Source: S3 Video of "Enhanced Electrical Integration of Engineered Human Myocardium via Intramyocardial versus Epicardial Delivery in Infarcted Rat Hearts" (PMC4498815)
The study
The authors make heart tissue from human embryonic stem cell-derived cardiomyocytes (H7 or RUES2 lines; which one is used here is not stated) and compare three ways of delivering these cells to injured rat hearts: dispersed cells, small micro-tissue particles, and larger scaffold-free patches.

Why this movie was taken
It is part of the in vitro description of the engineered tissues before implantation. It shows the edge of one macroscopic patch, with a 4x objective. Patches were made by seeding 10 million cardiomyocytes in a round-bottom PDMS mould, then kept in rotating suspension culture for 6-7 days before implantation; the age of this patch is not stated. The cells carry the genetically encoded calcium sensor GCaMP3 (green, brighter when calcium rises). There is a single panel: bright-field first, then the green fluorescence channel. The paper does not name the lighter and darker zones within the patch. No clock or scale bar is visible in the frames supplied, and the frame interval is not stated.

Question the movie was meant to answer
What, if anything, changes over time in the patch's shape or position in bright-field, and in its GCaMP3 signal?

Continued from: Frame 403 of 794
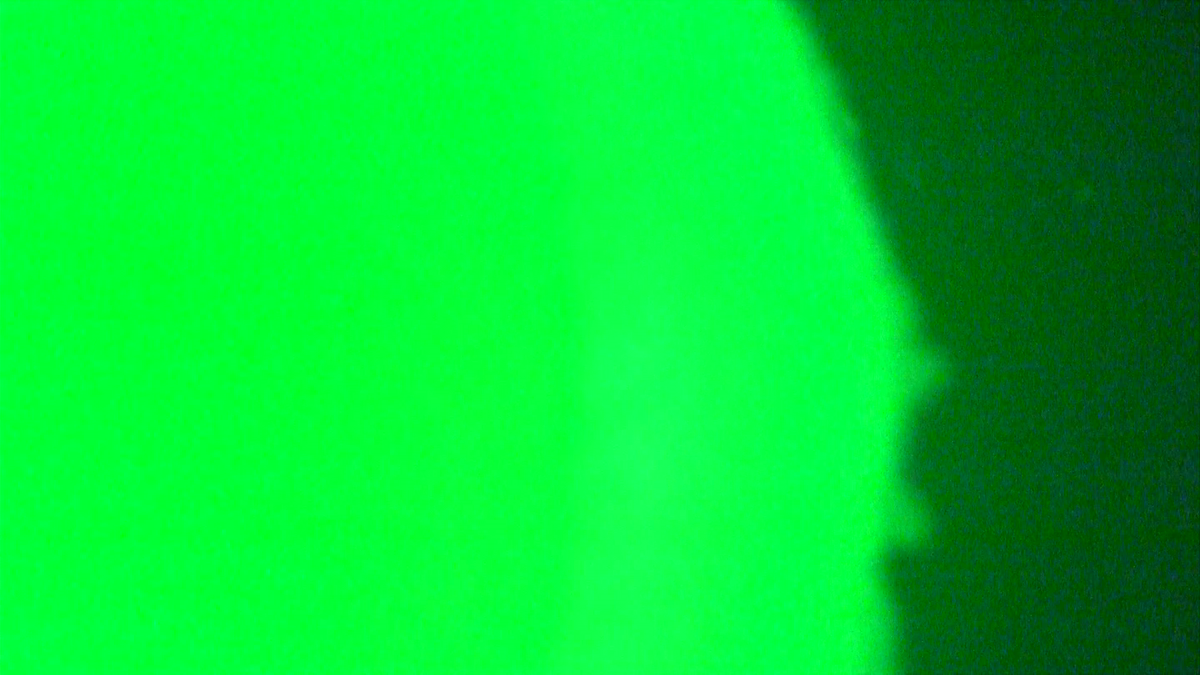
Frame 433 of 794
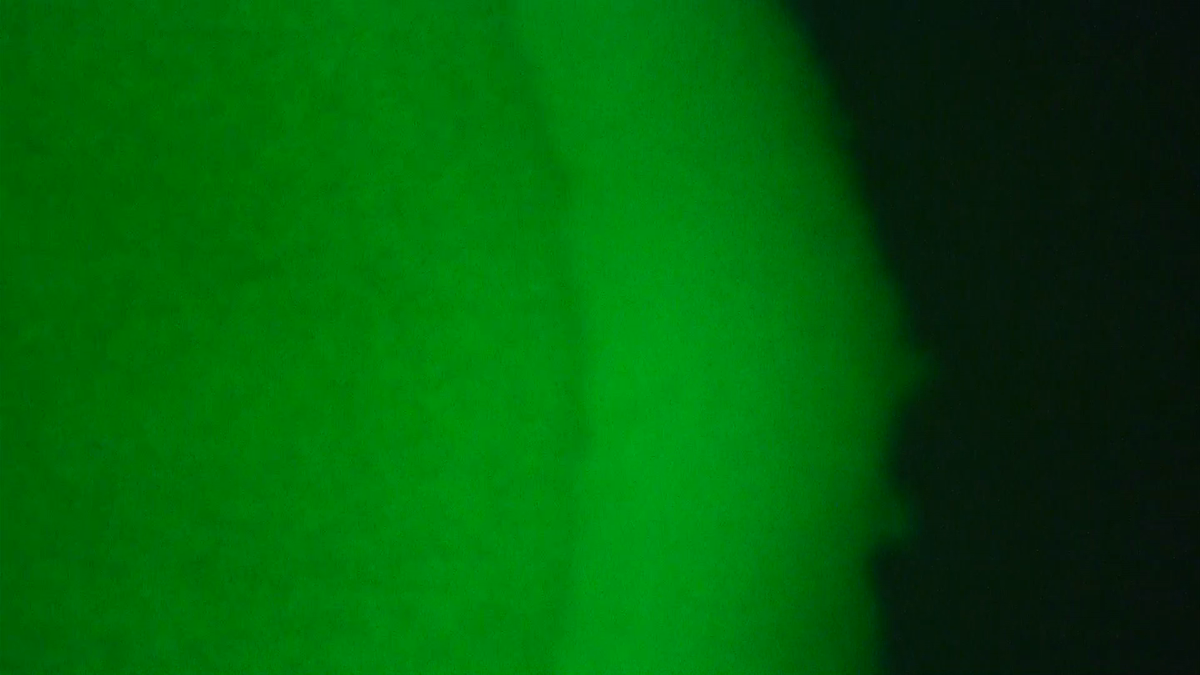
The patch's fluorescence falls steadily, and its edge is shaken, so this interval gives neither a readable calcium transient nor a secure beat. The buds and the notch below them jump inward and outward over the first frames and then settle partly inward. Once the tissue leaves saturation, the interior and the inner dark line can be followed too, and they shift inward with the rim by similar amounts. In the bright-field beats, rim and interior moved in opposite directions. A shared movement points instead to a jolt of the dish or microscope as the channel was switched, although a small beat could be hidden within it.

The signal falls everywhere at once along a smooth, slowing curve. The cell-free medium dims and loses grain with it, so the camera is probably lowering its gain or exposure. The micro-tissue movie of the same study shows a similar fall after its switch. Calcium clearance could add to it.

As the tissue leaves saturation, the brighter outer band reappears, divided from the interior by a narrow dark line. This supports a structural difference, probably in cell depth or packing, more than a regional calcium difference.

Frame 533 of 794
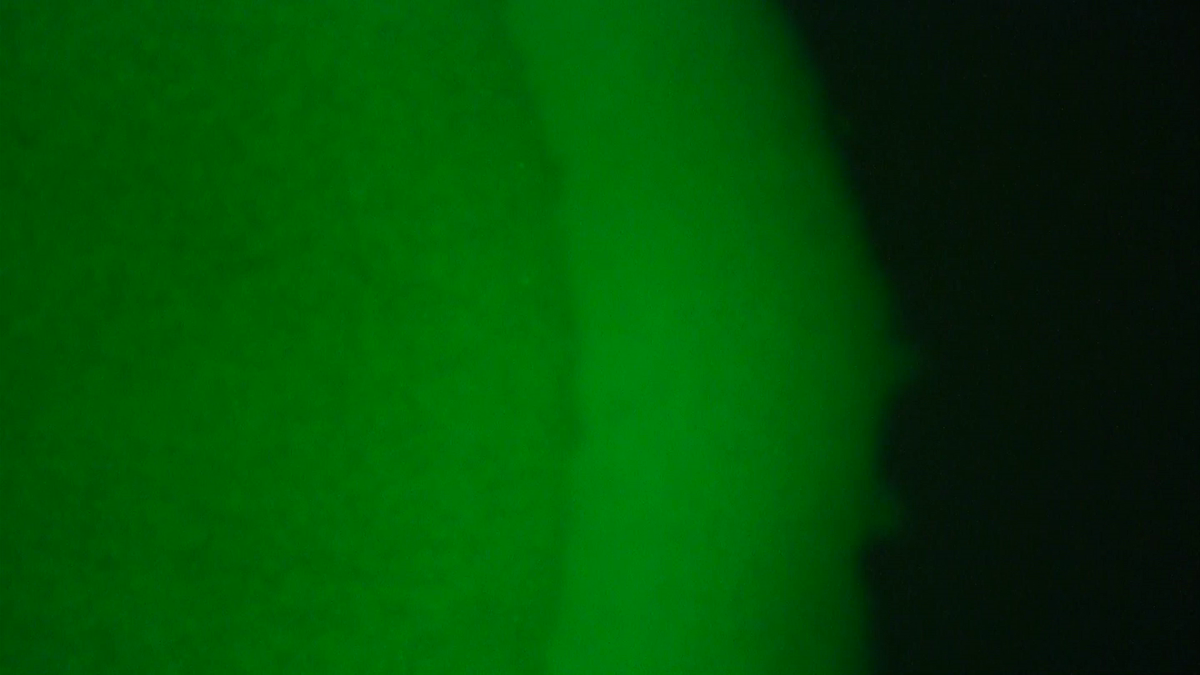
The patch fires its first clear calcium transient, and its rim moves with it. After the signal settles, GCaMP3 rises from about frame 455, peaks near frame 465 at roughly 30% above the level just before, and is nearly back by about frame 480. Outer band, interior and buds all take part, while the medium does not brighten, so calcium and not lamp light is rising.

The rim then swings outward, peaking around frames 471 to 473, about 6 to 10 frames after the calcium peak, and returns slowly as the signal stays low. This is the excursion seen in bright-field, now tied to calcium. The delay fits shortening driven by calcium; in other stem cell-derived cardiomyocytes contraction also begins only after calcium starts to rise [PMC5754453]. The outward position is thus probably the contracted one, with the rim bulging as muscle behind it shortens. The inner dark line moves inward and stays there, so the band is briefly wider and drift alone is not enough.

GCaMP3 decays more slowly than it rises, so clearance by SERCA and the sodium-calcium exchanger is probably faster than it looks. Near-simultaneous brightening fits gap-junction coupling.

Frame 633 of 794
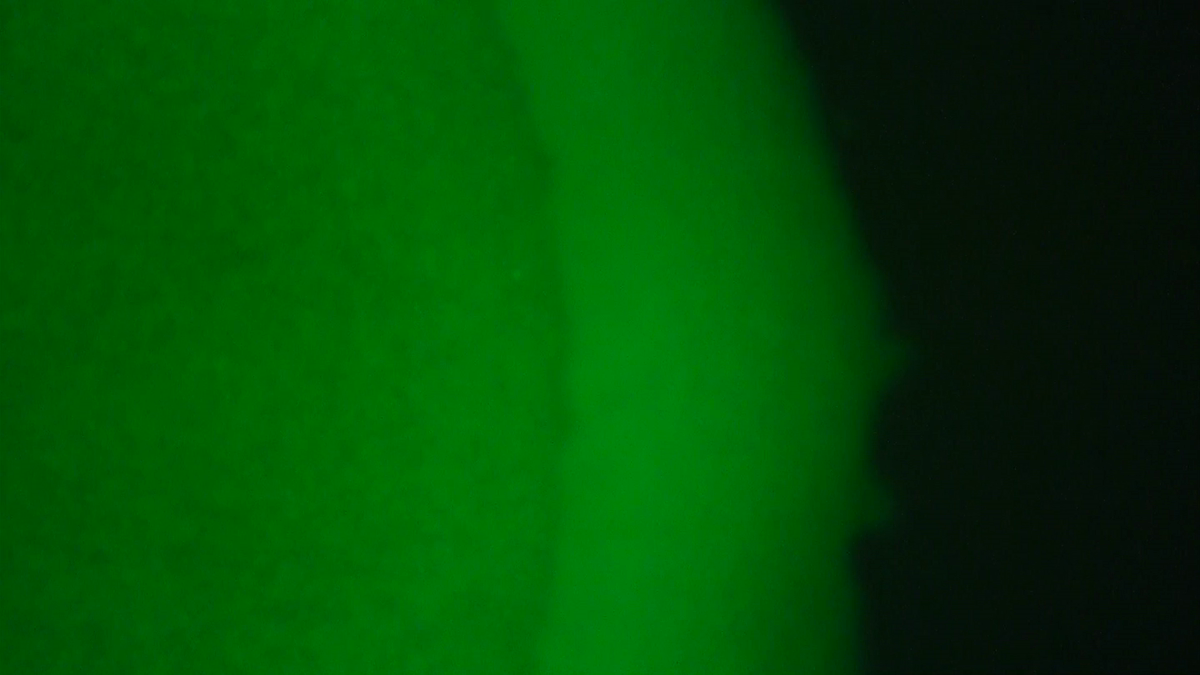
The patch fires and contracts again, about 100 frames after the last transient. GCaMP3 stays low until about frame 555, peaks near frame 565 at roughly 30% above its resting level across outer band, interior and buds, and is back to that level by about frame 580. The medium does not brighten; it dims slightly, perhaps because the camera compensates. Calcium entry and store release explain the rise better than changing light: in human stem cell-derived cardiomyocytes both contribute to such transients [PMC3069979]. The similar levels at both ends suggest that calcium returns to a resting phase without noticeable bleaching.

The rim follows. As calcium begins to rise the interior shifts a little along the margin, then the rim and both buds swing outward to a peak near frame 571, about 6 frames after the calcium peak, and return over some 40 frames. The inner dark line moves the other way and stays inward, so the outer band is briefly wider. The same order of calcium first and rim second, now in two consecutive cycles, makes excitation–contraction coupling the best explanation.

The rim ends farther inward than it began, continuing the slow drift.

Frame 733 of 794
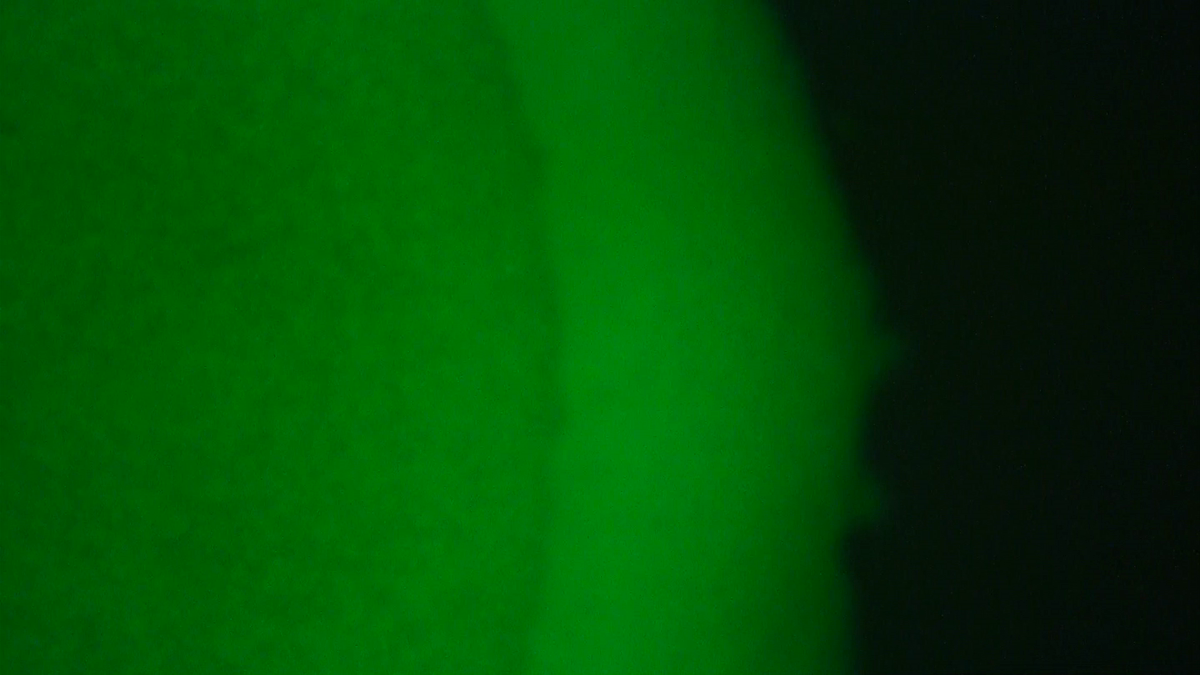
The patch completes a third calcium and contraction cycle, so its cardiomyocytes are cycling steadily and not running down. GCaMP3 begins to rise near frame 657, about 102 frames after the previous onset, peaks near frame 667 at about the same height as before, and is back to resting level by about frame 685. The medium again does not brighten. Recovery to a similar level suggests SERCA and the sodium-calcium exchanger still clear each load, though the movie shows only the fall.

The rim swings outward again and peaks near frame 673, about 6 frames after calcium, then relaxes slowly while the signal stays low. The inner dark line again moves inward after the calcium peak and does not come back, and the rim then catches up with it. Each beat therefore leaves the patch slightly farther inward. This could be drift, or a free-floating tissue creeping a little with every contraction.

The even spacing and constant size of the transients fit one pacemaker site driving a coupled tissue, but pacing was not described and no travelling front is resolved, so this is a guess.

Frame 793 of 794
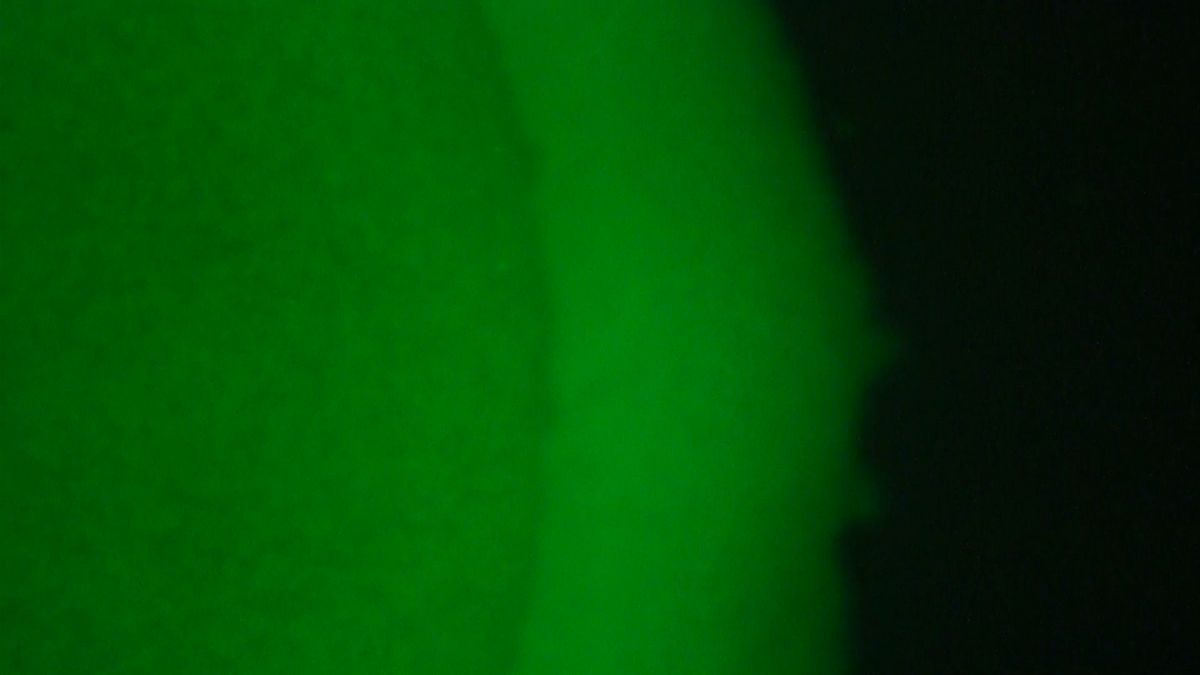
The patch fires a fourth clear calcium transient, about 104 frames after the third, so its cardiomyocytes are still active as the movie ends. GCaMP3 rises from about frame 761, peaks near frame 771 across outer band, interior and both buds, and is back close to its starting level by about frame 785. The medium darkens slightly instead of brightening, so the peak reports calcium and not extra light.

The rim and both buds swing outward once more, peaking near frames 777 to 779, and the margin has largely returned by the end, while the inner dark line steps inward. Calcium has led the rim by about 6 to 8 frames in this and earlier cycles, so repeated excitation–contraction coupling is well supported.

The lower part of the patch leads the upper by about 2 frames on the rise and equally on the fall, as it did in the three earlier transients. Excitation could spread from that side through gap junctions, but a camera reading line by line would give the same even delay, and the light switching off and on earlier showed such a readout. At the same height the outer band trails the interior by up to a frame, which readout cannot explain and which may be real conduction toward the rim.

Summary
The patch is a scaffold-free piece of human heart muscle that holds together, beats repeatedly and cycles calcium with each beat that can be checked. In bright-field (frames 1 to about 341) the rim makes four beats: a small inward dip, a quick outward swing and a slow return, with outward peaks near frames 27, 129, 201 and 299. The swing is only about 2–3% of the outer band's width. A slow inward drift, shared by most loose particles, runs underneath.

The view is shaken and dark around frames 327–399; the faint glow at 349–399 is not calcium signal. The jump at 401–403 and the fall to about 450 are mainly light and camera adjustment, with more shaking. GCaMP3 then shows four transients, starting near frames 455, 555, 657 and 761, each about 30% above rest and about 25 to 30 frames long. Outer band, interior and buds brighten; the medium does not. Each is followed by the same outward rim swing, peaking about 6 to 10 frames after calcium. In human stem cell-derived cardiomyocytes, L-type calcium entry and store release together make such transients and SERCA refills the store [PMC3069979].

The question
Yes, both change. In bright-field the patch keeps its overall shape but its rim swings out and back four times, at intervals of about 102, 72 and 98 frames, while the interior moves slightly the other way and most loose particles do not follow. In fluorescence, GCaMP3 rises and falls across the tissue about every 100 to 104 frames, and the rim moves in step, always after calcium. This order supports contraction driven by calcium, with the outward position probably the contracted one. The movie includes no test with a blocker, so cause is inferred from timing. The rate in beats per minute cannot be given without the frame interval. The lasting inward shift is mostly drift.

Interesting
1. The outer band blocks most transmitted light yet fluoresces more than the interior, and a narrow dim line separates them (frames 1, 533, 793). The patch may have a thicker or folded rim with a groove inside it. I am fairly confident of a structural difference, but not of its form. Optical sectioning and histology with troponin and nuclear staining would test it.

2. The lower patch leads the upper by about 2 frames in all four transients, on rise and fall alike. This could be a wave from a pacemaker site, but line-by-line camera readout, visible when the light is switched, gives the same pattern. The outer band also trails the interior by up to one frame at the same height, which readout does not explain. Confidence in a true wave is low. Fast global-shutter imaging, rotating the camera, and a gap-junction blocker would separate these.

3. The rim moves outward, not inward, when calcium is high, while the inner dark line steps inward and stays there until the next beat. The muscle behind the rim may shorten and thicken, pushing the free edge out, and a floating patch may creep a little with each beat. Confidence is moderate for the movement and low for the mechanism. Three-dimensional strain imaging with simultaneous calcium recording, with and without a myosin inhibitor such as blebbistatin, would test it.

